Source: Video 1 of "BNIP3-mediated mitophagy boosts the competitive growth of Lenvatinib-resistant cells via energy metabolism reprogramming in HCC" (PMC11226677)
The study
The authors culture Huh7 human liver cancer cells in rising doses of the drug lenvatinib for 6 months to derive a line called Huh7R, then grow Huh7R together with mCherry-tagged parental cells and study the behaviour and energy metabolism of both.

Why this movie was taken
It belongs to a set of four used to characterise the two lines, Huh7 and Huh7R, each filmed with and without 20 µM lenvatinib. This one shows parental Huh7 cultured alone, with no drug. It is a single greyscale panel that looks like transmitted light; the exact mode is not stated. These cells carry no mCherry tag and no fluorescent marker is described. Imaging was on a Perkin Elmer Operetta high content system, 10X objective, for 48 h; the methods for time-lapse give one image every 30 min, starting after cell attachment. No clock or scale bar is visible in the first and last frames.

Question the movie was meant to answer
How do parental Huh7 cells behave over 48 h without lenvatinib, as a reference for the other three conditions?

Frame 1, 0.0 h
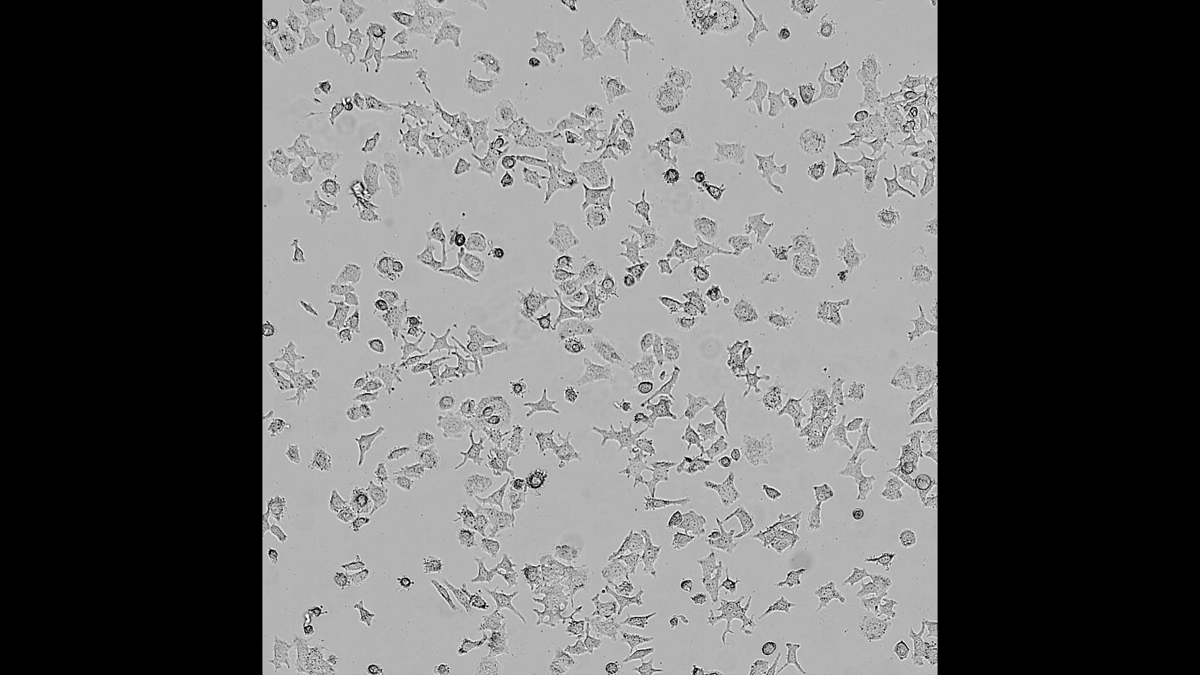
These are Huh7 cells, an epithelial line from a human hepatocellular carcinoma, growing on a flat substrate. They normally attach through integrins, spread by pushing out actin-rich protrusions, bind neighbours through cadherin junctions and multiply into packed islands. In other work, FGF19–FGFR4 signalling supports growth in Huh7, and lenvatinib inhibits FGF and VEGF receptors. Here that signalling is left undisturbed, so the movie sets the baseline for division, motility, cohesion and spontaneous death against which the drug-treated and Huh7R cultures will be judged.

The population has attached but is sparse and still settling. Many cells are flat and angular, with several pointed protrusions gripping the substrate, while others are broad, thin and rounded in outline, so spreading is uneven. Singles and loose clusters of a few cells leave most of the substrate bare, giving room for both migration and growth. Scattered compact, dark, rounded cells could be late to spread, in mitosis or dying; one frame cannot separate these, though those with ragged, blebby edges are probably unhealthy. One unusually large, flat cell holds two dense oval bodies, perhaps engulfed cells or cells lying on top of it. Without a label, contrast reports only shape and thickness, so cell fate must be read from what follows.

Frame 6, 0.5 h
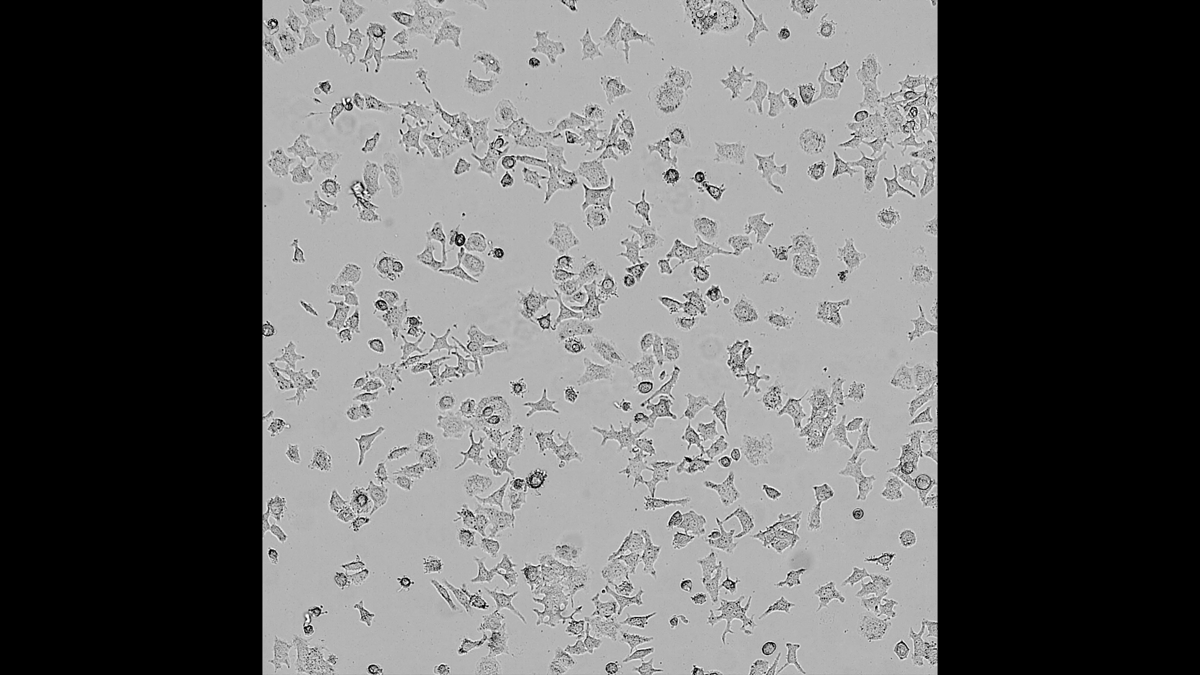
The Huh7 population shows no detectable change over this interval: every cell keeps its outline, down to the fine protrusion tips and cytoplasmic granules, and no rounded cell spreads, divides or breaks up. Stillness this complete is unlikely to be biological, because live spreading epithelial cells normally ruffle and shift their edges within minutes. With one image taken every 30 min, the movie is probably still holding its first exposure, so this says nothing about how motile the cells are. For the same reason it cannot settle whether the compact, rounded cells are late to spread, in mitosis or dying, or whether the large flat cell has engulfed its two dense bodies.

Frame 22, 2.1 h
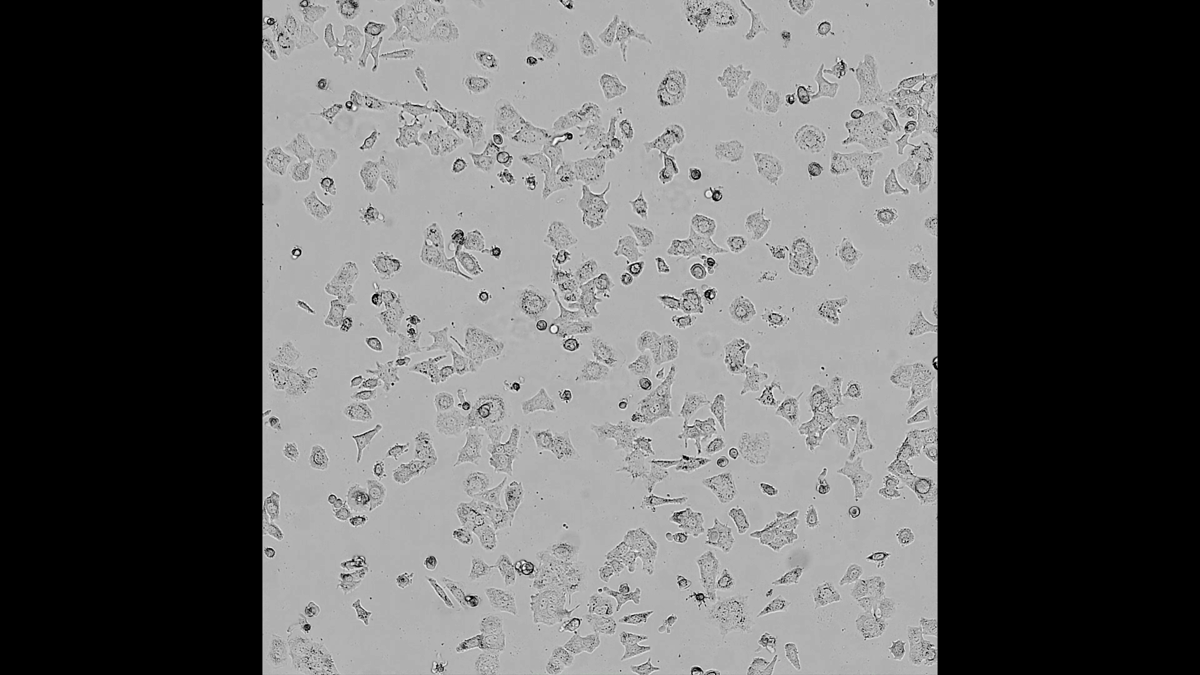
The Huh7 cells are filling in their outlines. Many that were star-shaped, with thin arms and concave edges, now have broad, smooth margins; one isolated star-shaped cell has become a compact, nearly four-sided sheet without moving far. Probably Arp2/3-driven lamellipodia push out between the anchored arms while new integrin adhesions hold the gained area. The spiky shape could be unfinished spreading after plating, or recovery from a contraction caused by cooling or medium change. Neighbours in loose clusters now abut more broadly, as expected if cadherin contacts are forming, and most cells stay near where they began.

A minority do not recover. One dark, ragged cell burst into large blebs, then vanished from its site, so it probably died and detached, without drug. Other rounded cells persist, and no division is clear. The large flat cell now shows one obvious dense body rather than two, which weakens stable engulfment of both. The changes since 0.5 h support the earlier view that its stillness was a repeated exposure.

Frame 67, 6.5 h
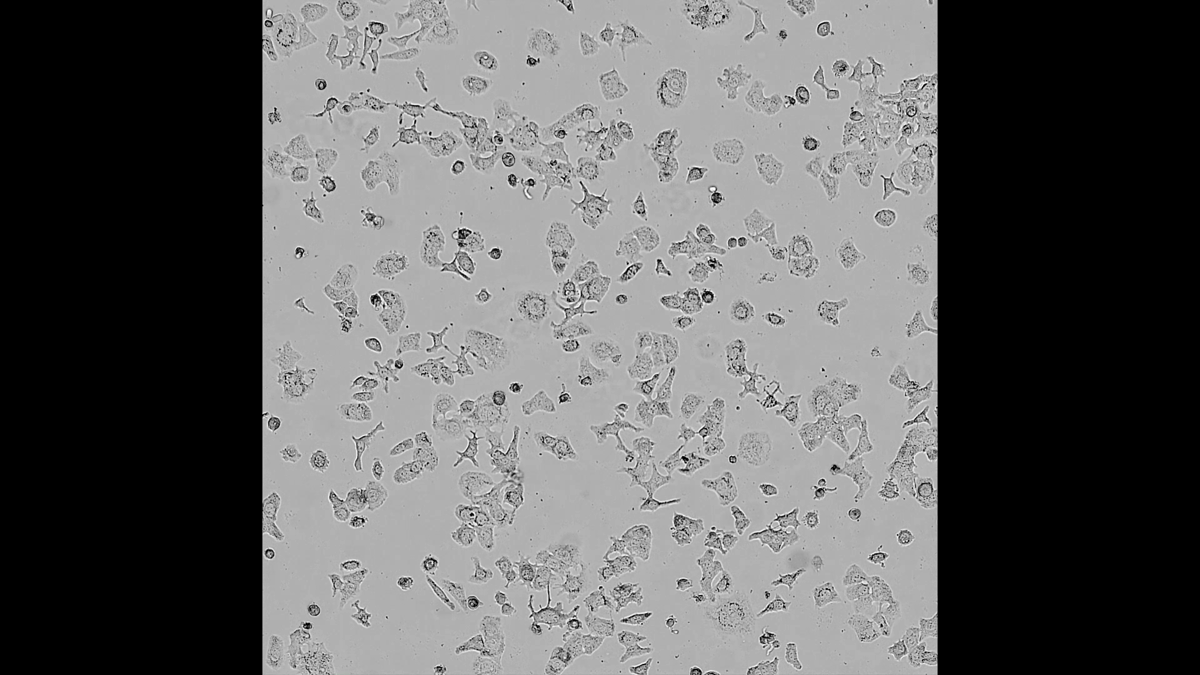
Huh7 cells are already dividing, while the population remodels its shape more than it travels. In the upper right, an isolated dark sphere becomes two-lobed by 3.1 h and two touching cells by 3.6 h, and both daughters are flat by about 6 h. A disc-shaped cell elsewhere is a sphere at 6.0 h and two small, equal, touching round cells at 6.5 h. Mitotic rounding followed by cytokinesis explains both, so some of the compact cells seen at the start may also have been in mitosis.

Many cells keep broad, smooth edges, but others draw in cytoplasm between fixed attachment points. One isolated cell pulls back into a star with several thin arms, and cells in a chain stretch into a narrow cord. Probably local actomyosin contraction outpaces lamellipodial growth while adhesions at the tips hold. This corrects my earlier reading: the spiky shape is a state that cells can re-enter.

One formerly ragged cell is now smooth and round, so ragged edges do not always mean death. A compact round body moved against a disc-shaped neighbour, overlapped it, then disappeared from view, through engulfment, flattening or detachment. The dense body on the large flat cell shifted toward its margin, favouring a cell lying on top over stable engulfment.

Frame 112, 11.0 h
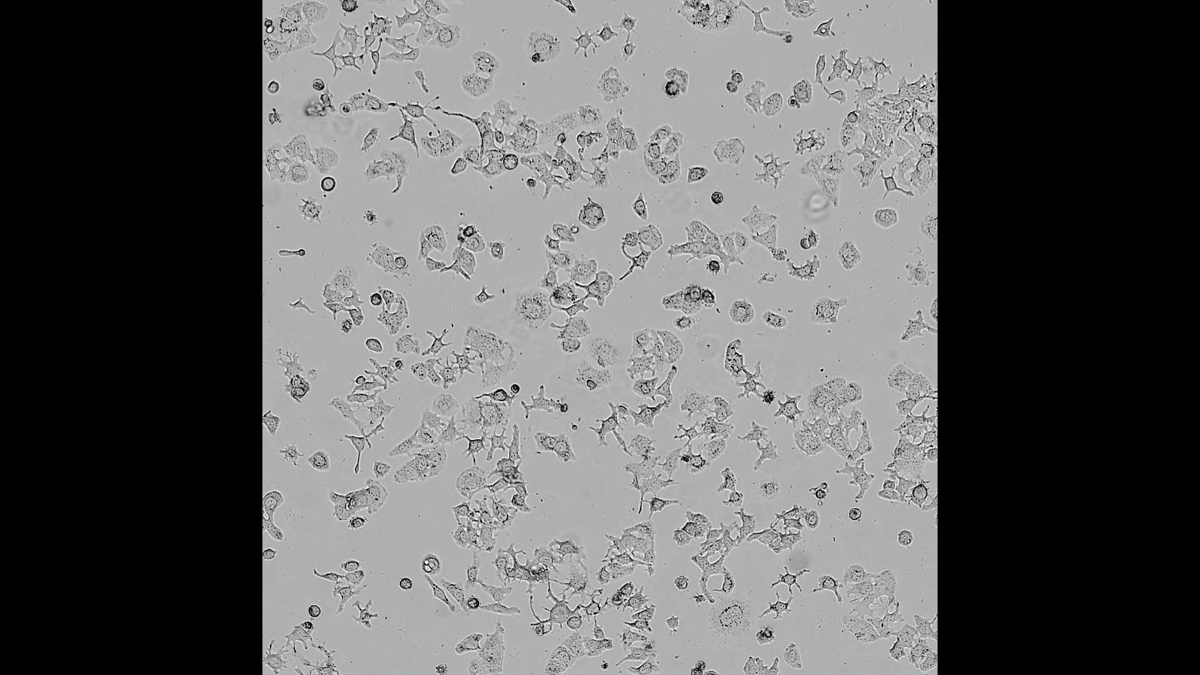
Huh7 cells are shifting further toward a contracted state, while close neighbours stay linked by thin arms. One broad sheet draws in by about 8 h, leaving star-shaped cells joined by strands around bare substrate, and an isolated four-sided cell becomes a many-armed star. Probably actomyosin tension pulls the margins inward while adhesions at the arm tips resist, which strengthens the view that spikiness is an active, re-enterable state. One long-armed cell held its shape for hours, then rounded within a single 30-min step before 11.0 h; lost adhesion and mitotic entry would look similar.

Division continues: a broad disc-shaped cell is a dark sphere by 8.5 h and a touching pair by 9.0 h, and the daughters spread, touch their neighbours and grow arms by about 11 h.

Contacts form mostly by spreading. A forked cell with a lengthening tail keeps its body in place while a neighbouring pair spreads down to its arm by about 9.0 h. One small cell does travel, rounding and settling against a nearby group between 8.0 and 9.0 h. The dense body that lay on the large flat cell elongates into a spindle at its margin, so it was a separate living cell, not engulfed. A small triangular cell shrinks and disappears by about 10 h, probably through spontaneous death or detachment.

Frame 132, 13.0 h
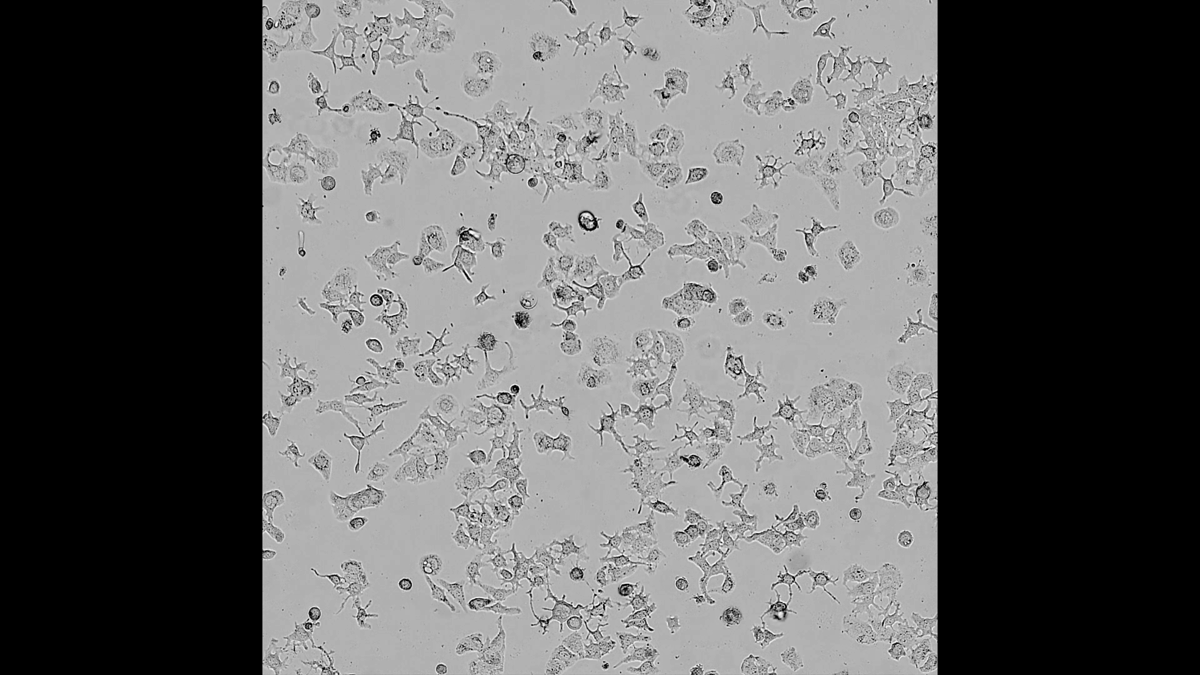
Huh7 cells keep dividing without drug while some neighbours swell or collapse. One disc-shaped cell contracts into a dark sphere by about 11.7 h and is two equal, touching cells by 12.0 h, as in the earlier divisions; mitotic rounding and cytokinesis therefore fit within about an hour. A similar close pair elsewhere spreads and separates into two star-shaped cells.

Another rounded cell, which was a long-armed star until just before 11.0 h, swells a large, clear bubble by 12.0 h, then becomes a thick-rimmed shell. Probably its membrane detached from the actin cortex and water entered, as in necrosis or late apoptosis, though no sign of lysis is visible.

Several broad, flat cells also lose most of their spread area. One collapses between about 12.3 and 12.7 h, leaving thin arcs along its former margin, probably retraction fibres where adhesions still hold. Another becomes dark and ragged, with a pale vesicle beside it by 13.0 h, which favours death. The rest could equally be entering mitosis; only daughters or fragments will tell.

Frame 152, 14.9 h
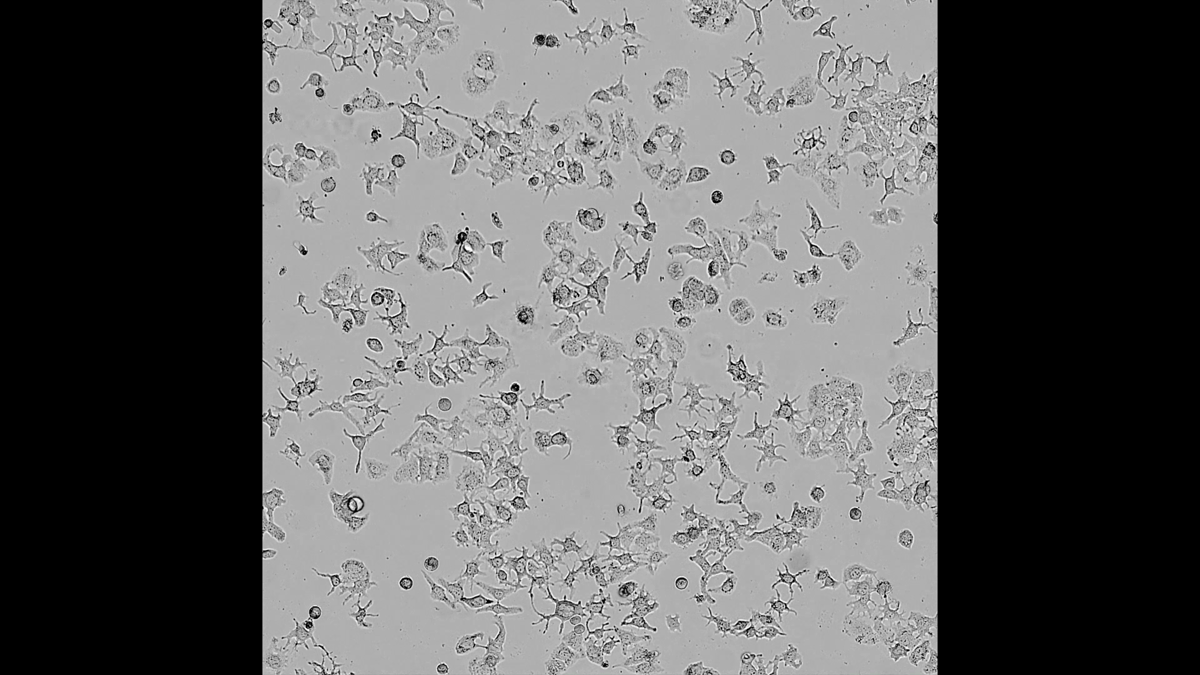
The Huh7 population is in a burst of division, and much of the recent loss of spread area now reads as mitotic rounding. One disc-shaped cell is a dark sphere by 14.0 h, a touching pair by 14.6 h, and two flatter daughters by 14.9 h. A broad granular cell rounds by 14.6 h and is a pair by 14.9 h. A long-armed star also rounds by 14.0 h, then yields two cells that grow short arms. Mitosis therefore starts from either shape; adhesions are probably dismantled as cortical tension rises, then rebuilt after cytokinesis. The cell that left thin arcs gave way to spread, angular cells, probably daughters.

My reading of the bubble-bearing cell as dying needs softening: its thick-rimmed shell has regained granular cytoplasm around a clear space. A similar bubble appears in a flat group by 14.6 h, probably a large vacuole or a blister. The dark, ragged cell stays attached with a faint fringe, so its fate remains open.

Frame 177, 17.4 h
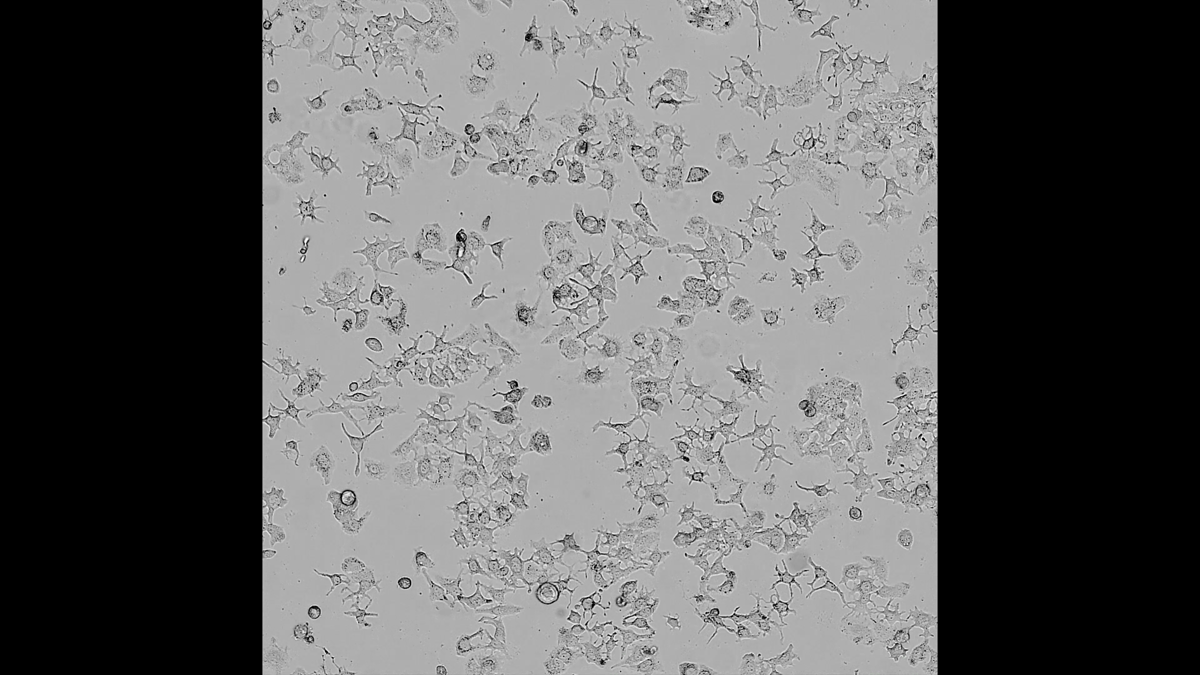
Division continues among these Huh7 cells, with rounding brief in some and prolonged in others. A star-shaped cell beside the central gap is a sphere by 16.2 h, a touching pair by 16.6 h, and flattens against its neighbours by 17.4 h. Another star rounds by 16.6 h and is a pair by 17.4 h. Mitotic cells thus appear to give up their shape and adhesions for roughly an hour, then reattach near where they started.

An unusually large, many-armed cell swells at its centre by 15.7 h, loses its arms by 16.2 h and remains one thick-rimmed sphere at 17.4 h. It could be a polyploid cell delayed in mitosis, but osmotic swelling or death would look similar. Another rounded cell becomes two-lobed by 16.2 h, then disappears from its site, probably detaching.

Two adjoining cells, one with a hooked tail, draw into a single granular mass, by overlap, engulfment or fusion. The dark, ragged cell has extended its fringe, which weakens my inference that it was dying.

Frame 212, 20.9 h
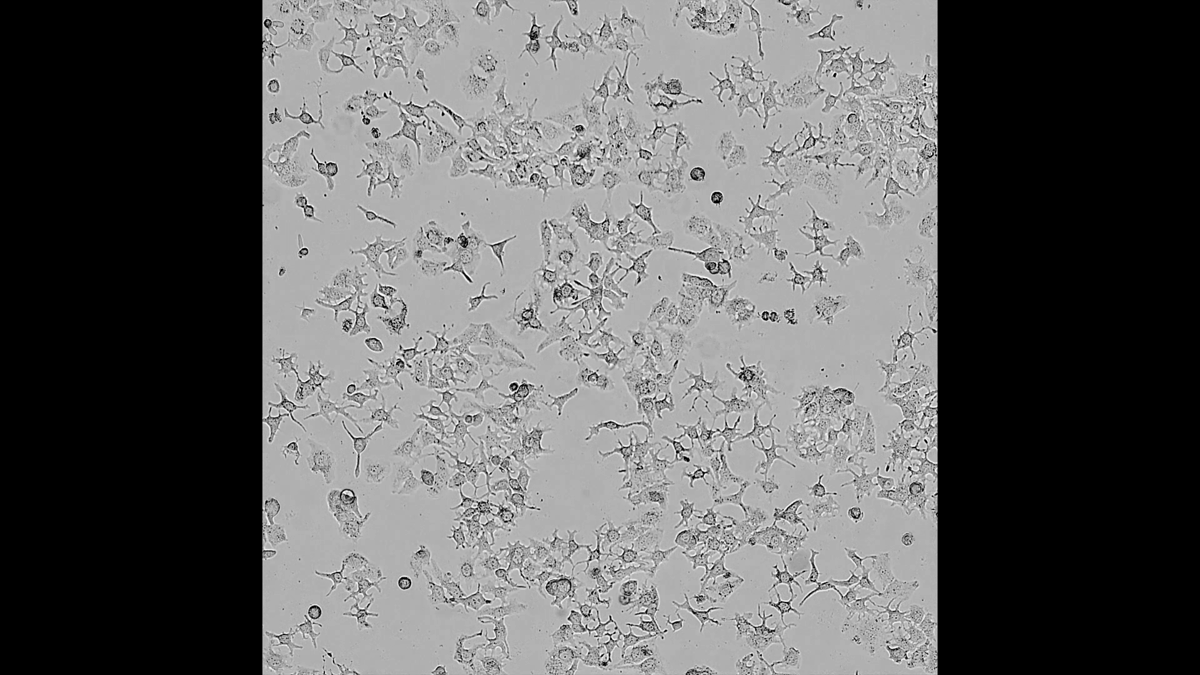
The Huh7 population keeps dividing, and daughters usually return to the substrate quickly. A spiky disc at the upper edge of the central gap is a dark sphere by 19.2 h, a touching pair by 19.7 h and flat again by 20.9 h. An isolated many-armed star rounds by 19.7 h and is a pair by 20.9 h. The pair beside the gap at 17.4 h had already put out arms by 18.0 h. The gap remains open, so division is adding cells to existing groups faster than migration closes bare space.

The unusually large sphere did not die, as I had allowed: its clear space shrinks after 18.0 h, and it flattens into one broad granular cell. Probably it recovered its cortex and volume; mitotic exit without cytokinesis could look similar, but no nuclei can be counted here.

Loose remains can mimic fragmentation. A dark, ragged clump arrives whole beside a small spiky cell by 17.9 h and does not change. The spiky cell beside it is a smooth sphere by 20.4 h and two equal, touching cells by 20.9 h, so the three dark bodies there are one settled clump, probably a dead cell, and a new pair of daughters. Another sphere has stayed round throughout, too long for the mitoses seen here.

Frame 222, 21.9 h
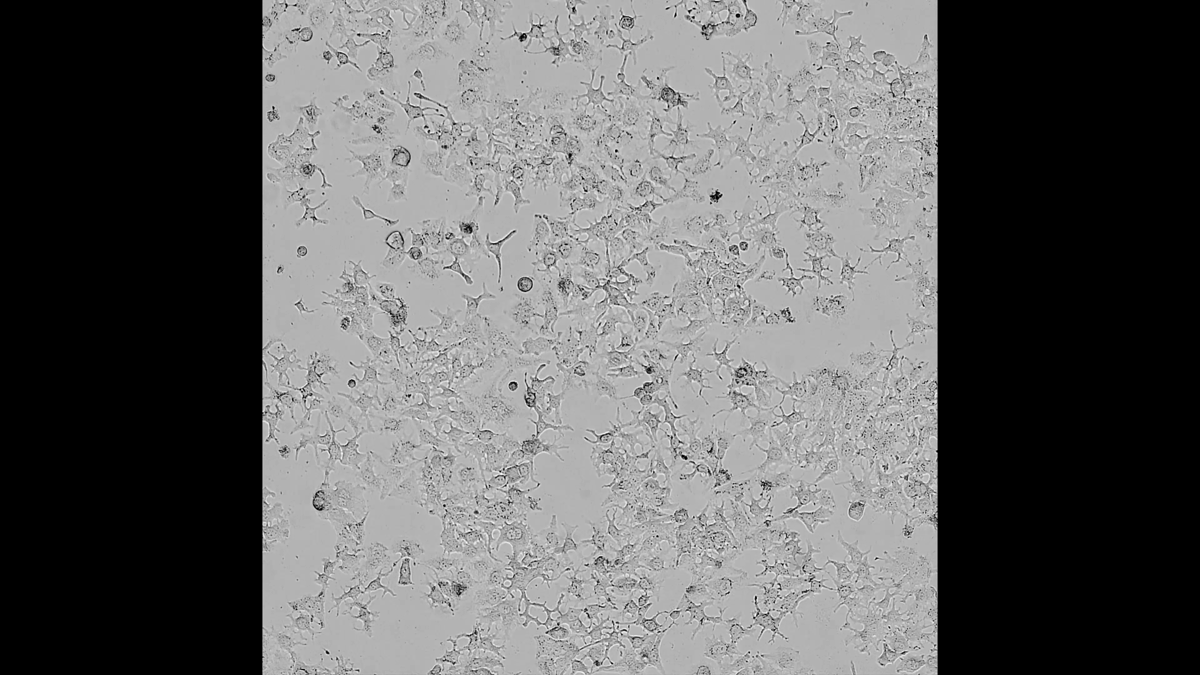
The Huh7 population abruptly appears much more crowded and spread: between 21.7 and 21.9 h, thin, granular cells occupy much of the bare substrate between groups, including the strip below the upper island, and the central gap narrows. The covered share of the field jumps from about 67% to 77%, as much as the previous nine hours or so had added, although focus changed too. Division and migration cannot do this in one 30-min step, and the preceding step showed only local changes, such as a tailed cell shortening its tail. Persistent cells, including a long three-armed cell, show that the field is the same. Companion cultures of Huh7R, with and without lenvatinib, and of mCherry-tagged Huh7 break at the same point, so hours of recording are probably missing from the whole run and this is not a response of Huh7 alone. Rates across the jump cannot be trusted. Fresh medium during the pause could also have promoted spreading, but would not explain so many apparent extra cells.

Proliferation, lamellipodial spreading and migration probably together turned separate groups into a loose network, still with many spiky cells. One sphere is replaced at its site by a dark, ragged cluster, consistent with apoptotic fragmentation; its neighbouring sphere has gone, by detachment, spreading or movement.

